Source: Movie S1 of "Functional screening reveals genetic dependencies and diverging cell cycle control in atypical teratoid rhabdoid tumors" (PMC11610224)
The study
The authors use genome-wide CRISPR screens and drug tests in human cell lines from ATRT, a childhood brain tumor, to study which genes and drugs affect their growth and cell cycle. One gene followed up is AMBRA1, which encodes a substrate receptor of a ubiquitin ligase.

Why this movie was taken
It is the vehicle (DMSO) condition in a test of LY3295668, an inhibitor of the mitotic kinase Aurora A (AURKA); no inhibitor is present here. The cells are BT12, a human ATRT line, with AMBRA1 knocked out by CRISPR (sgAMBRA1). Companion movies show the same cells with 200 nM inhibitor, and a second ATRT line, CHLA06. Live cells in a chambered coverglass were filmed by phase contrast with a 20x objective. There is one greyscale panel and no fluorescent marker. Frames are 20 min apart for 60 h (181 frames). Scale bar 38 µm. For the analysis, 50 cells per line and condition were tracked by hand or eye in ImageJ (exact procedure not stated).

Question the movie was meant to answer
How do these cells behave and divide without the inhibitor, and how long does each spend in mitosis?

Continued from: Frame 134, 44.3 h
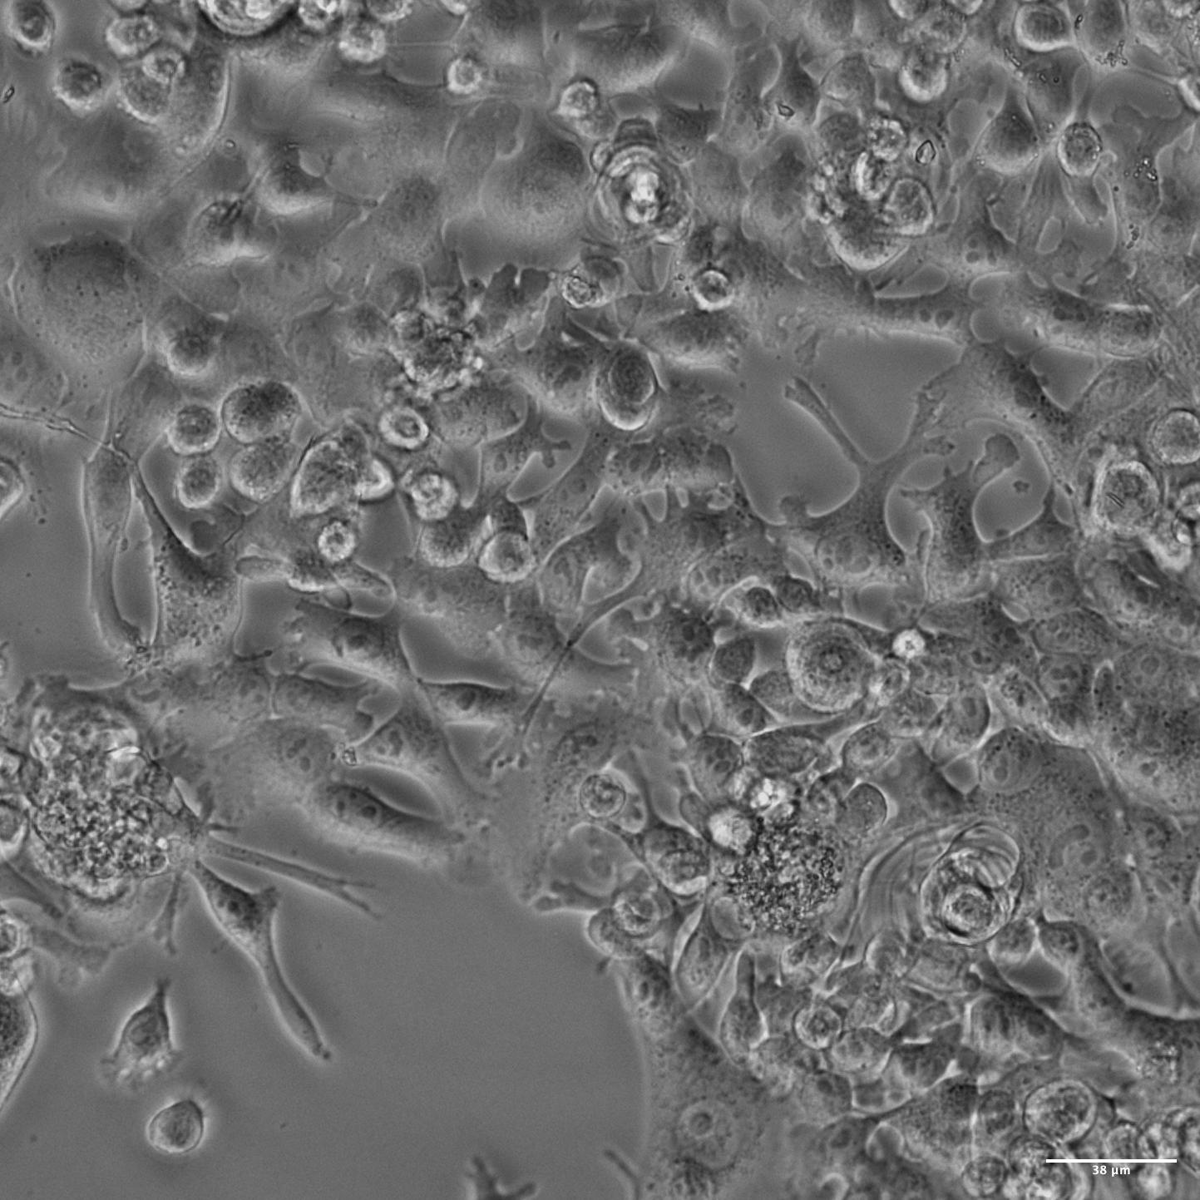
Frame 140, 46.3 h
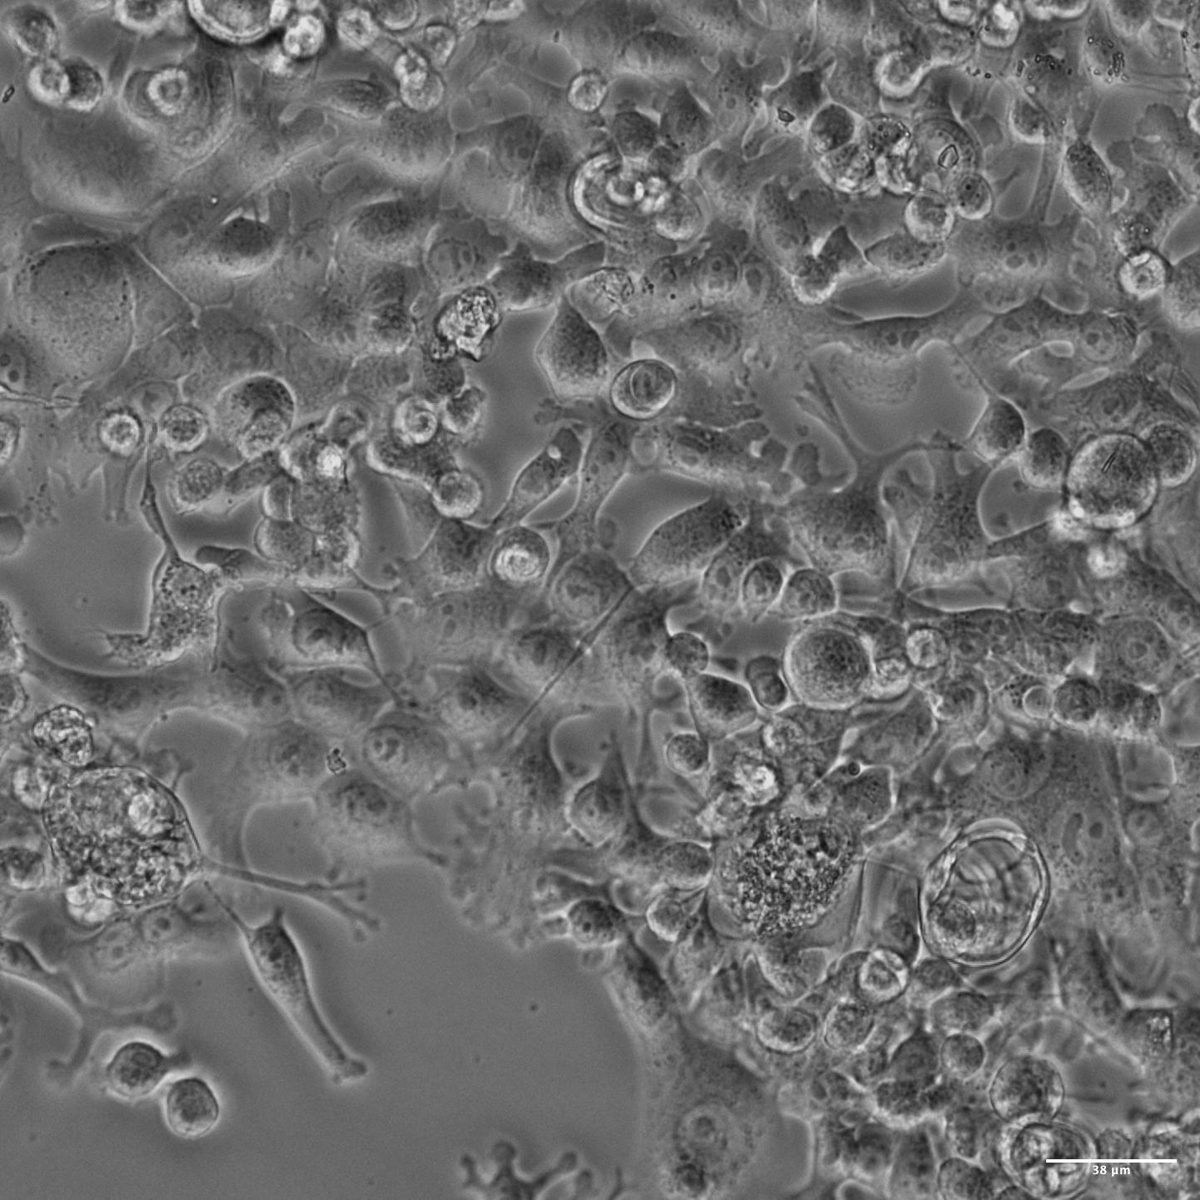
Apoptosis of the central refractile cell now runs to completion. It blebs until about 45.0 h, then condenses within 20 min into a compact granular body that persists, as expected when caspase-driven contraction breaks down the cytoskeleton. A bare gap opens beside it by 46.0 h, probably because it and rounding neighbours lost their hold on the glass. Elsewhere, cells spread over much of the gap between the colonies, so the sheet is both sealing and tearing.

The enclosed compartment refills, becoming a taut oval with its granular body pushed to one side, which supports repeated fluid uptake and release by a vacuole, with or without entosis.

Below the new gap, a cell is round at 45.7 h and two bodies lie together at 46.0 h, a possible division, though neighbours crowd the site. The smooth oval cell nearby stays round and uncleaved. The isolated round cell rounds again, so its respreading did not last. The teardrop cell rounds beside it; the two are not new daughters, since both were already there.

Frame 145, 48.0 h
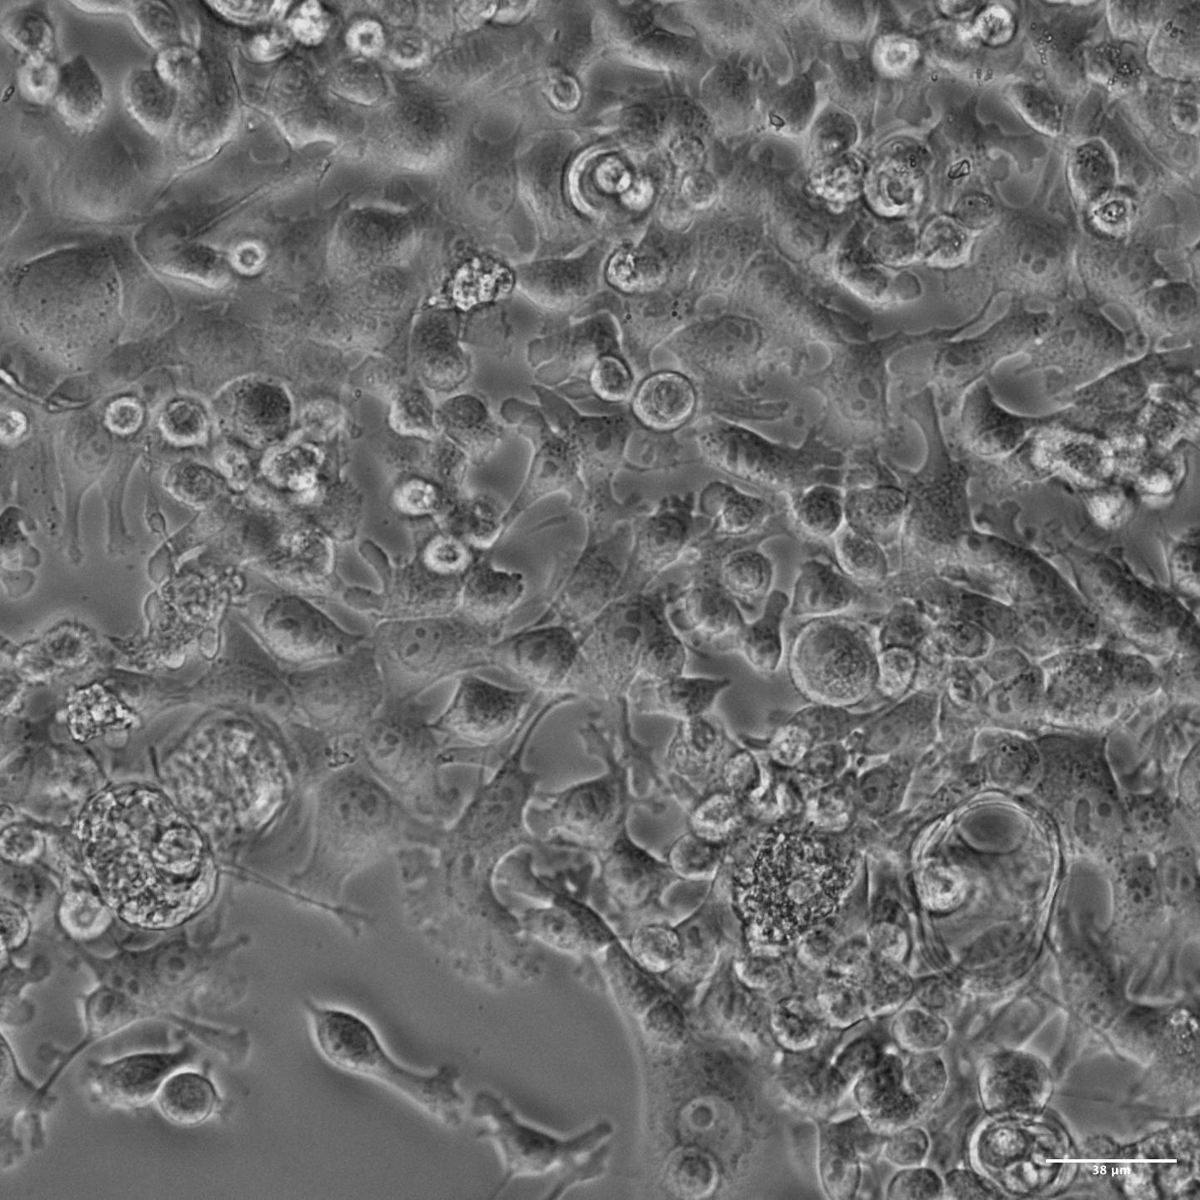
One mitosis appears to give three daughters. A broad granular cell below the gap at the right pulls in its edges and is compact by 47.0 h; by 47.3 h three smaller rounded cells occupy its place, still clustered at 48.0 h. Rapid rounding and splitting fits mitosis with working Aurora A. If all three are daughters, the spindle was probably multipolar, as can happen in large polyploid cells with extra centrosomes; a neighbour may have joined instead, and no furrow is visible.

Nearby, the large round cell breaks within 20 min into refractile, bleb-like bodies that remain clustered, so this is probably apoptosis rather than division. At the left, the granular triangular cell blebs at its edge and its long process becomes beaded, while a granular body swells out beside the vacuolated mass from 47.0 h, probably more degeneration.

The enclosed vacuole enlarges further, favouring continued fluid uptake. The teardrop cell respreads while its round partner does not.

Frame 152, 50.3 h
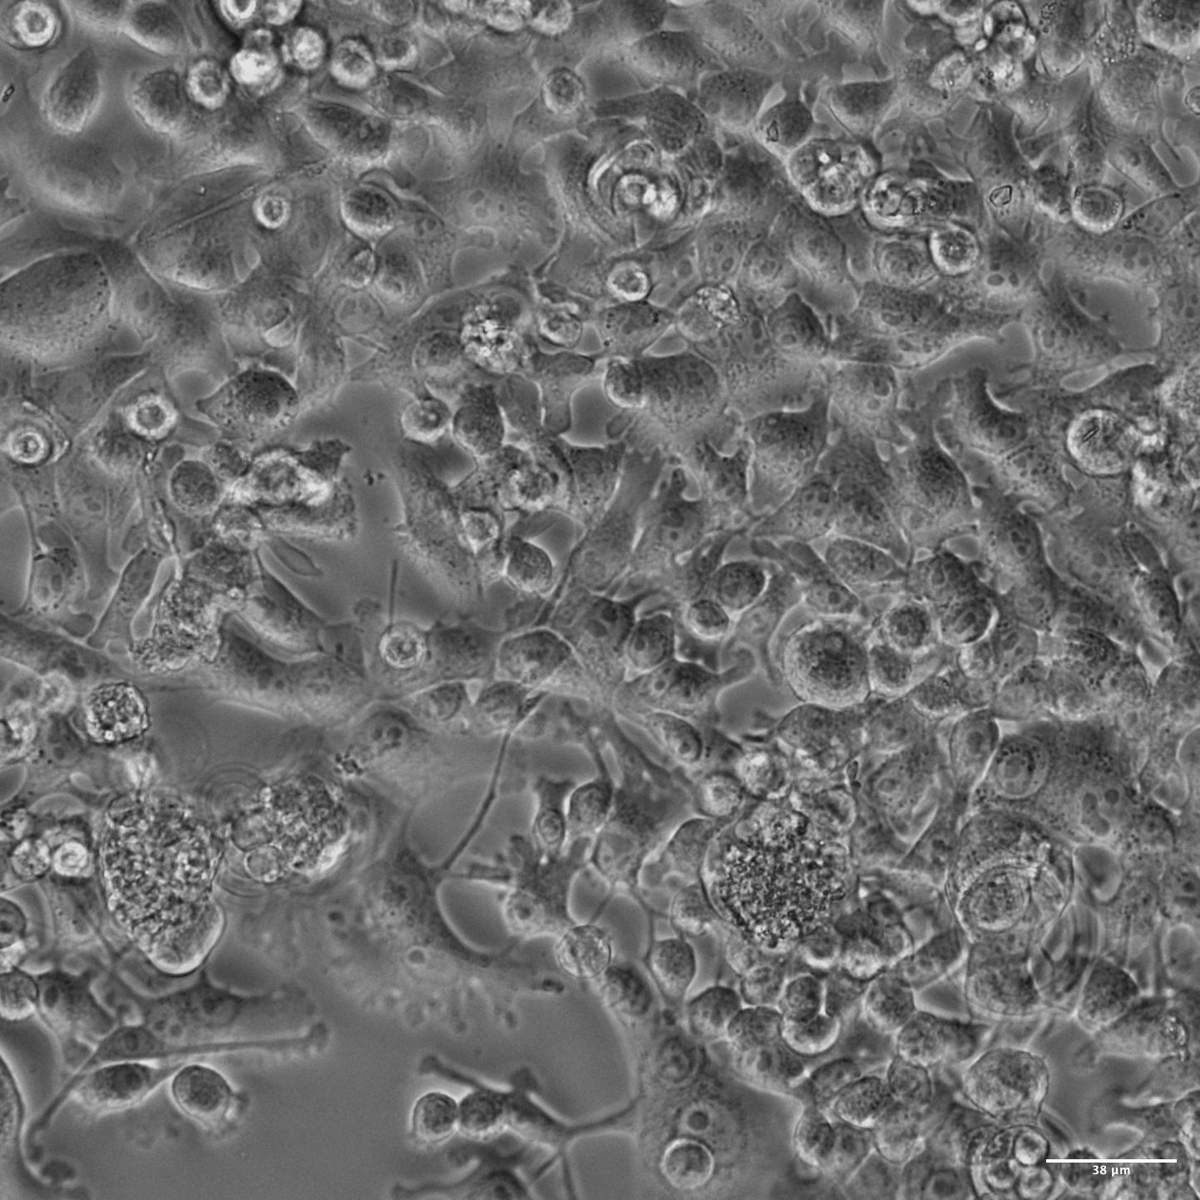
Two cells run through the rounding-to-pair sequence expected of mitosis with working Aurora A. In the upper colony a broad cell draws in from about 49.3 h and is a smooth, large, rounded cell by 50.0 h; by 50.3 h a smaller rounded cell and a second body meet there at a narrow junction, probably late cytokinesis. In the open gap, the spindle-shaped cell retracts its process and rounds by 48.7 h, is a smooth oval at 49.0 h, and is two equal bodies by 49.3 h. Its multipolar neighbour stays spread and separate alongside, so both bodies are daughters.

By contrast, a smooth round cell flattens between 48.3 and 49.3 h into one spread cell, so its rounding ended without cleavage: probably reattachment, less likely mitotic slippage.

The enclosed vacuole collapses to a smaller, wrinkled oval, fastest around 49.3–49.7 h, reversing its enlargement and again suggesting fluid release. The compact apoptotic body now lies over or within a spread cell, perhaps being engulfed. Gaps reopen on the left as cells pull apart.

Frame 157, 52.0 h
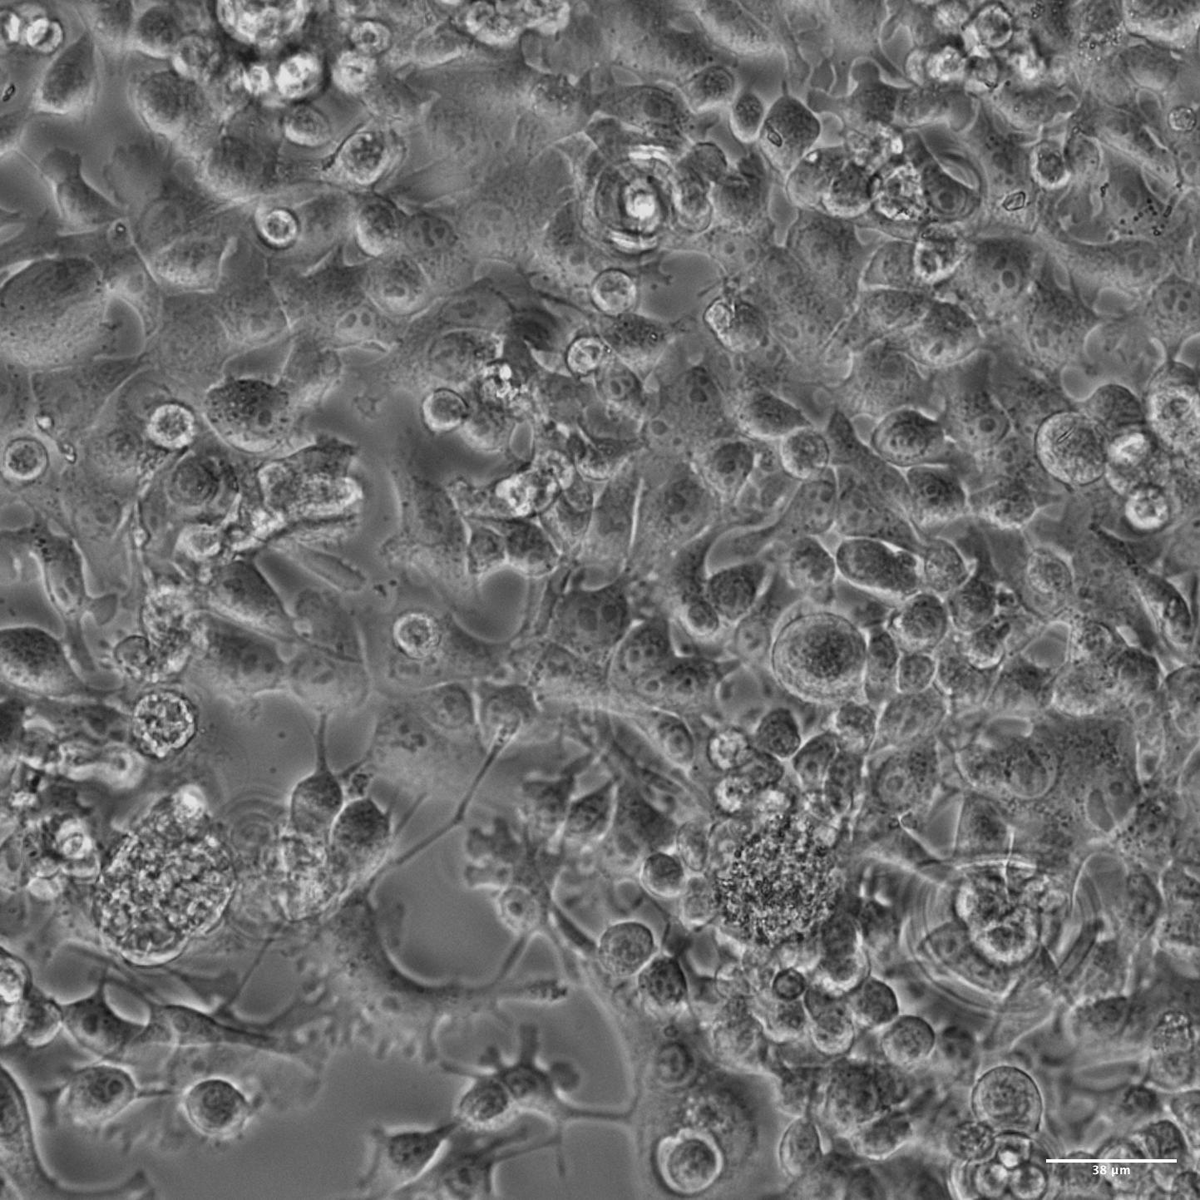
Healthy cells are moving through space left by degenerating ones. Beside the large vacuolated cell, two smooth cells, each drawn into a process, appear against the granular body between about 51.7 and 52.0 h, where none was distinguishable at 51.3 h. They probably crawled out from beneath it; with no preceding rounded cell or furrow seen, I would not call them new daughters. The granular body blurs and shrinks, while the vacuolated cell rounds up and loses most of its clear cap, as expected if cortical support is failing. Above them, another granular cell collapses into fragments.

In the open gap, the rounded pair stays side by side and respreads with club-ended fingers, which supports division without proving it. Its round neighbour now shows a clear nucleus, so it is in interphase, not mitosis.

The enclosed compartment becomes taut by 51.7 h, then by 52.0 h holds lobed bright material within concentric rings. It is probably bulging out of focus, its contents possibly fragmenting.

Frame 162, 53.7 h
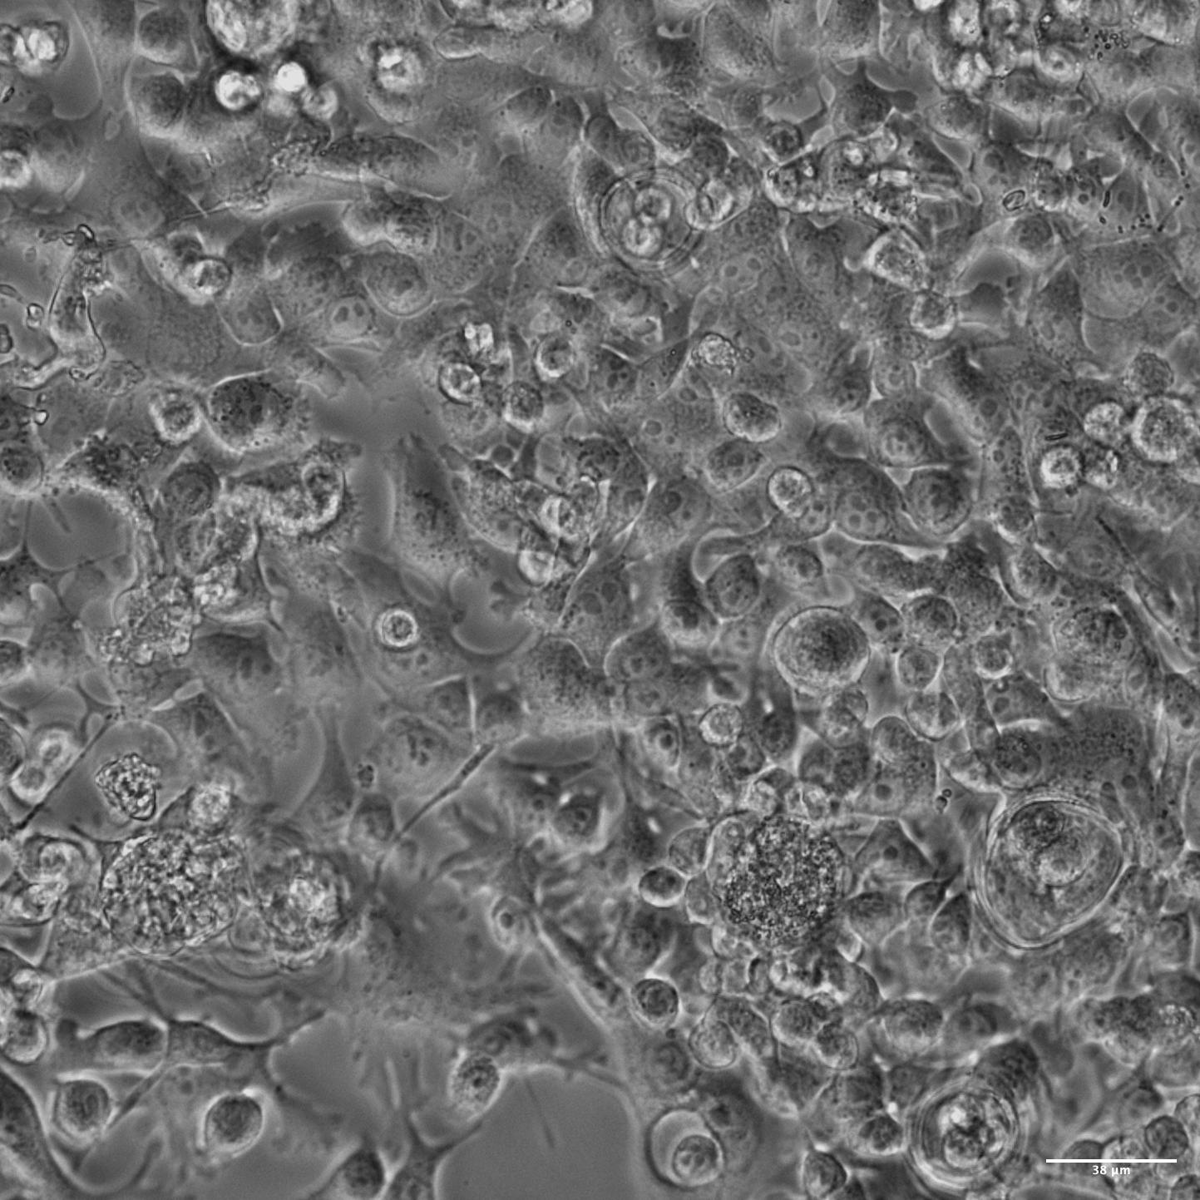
Cell loss and repair are running side by side. At the left, a large, broadly spread granular cell fails between about 52.3 and 53.0 h: its edge tears and it shrivels into ragged, refractile strands, exposing glass. That speed suggests sudden loss of adhesion and membrane integrity, probably death, although the route is unclear. In the open gap, by contrast, the bare crescent closes from about 53.0 h as neighbours spread thin lamellae across it. The two smooth cells beside the granular body flatten into this region, confirming that they are motile and viable.

The enclosed compartment expands to a large, taut-walled chamber by 53.3 h, with a coherent rounded body at its top. That argues against the fragmentation I suggested at 52.0 h and supports renewed fluid filling, with or without entosis.

A second cell-in-cell structure forms at the lower edge. A small round cell has rested on the very large flat cell, beside its nucleus, since about 46 h; a clear crescent opens around it from 52.0 h and is a wide vacuole by 53.0–53.7 h, as if the flat cell were enclosing it. I see no convincing new cleavage.

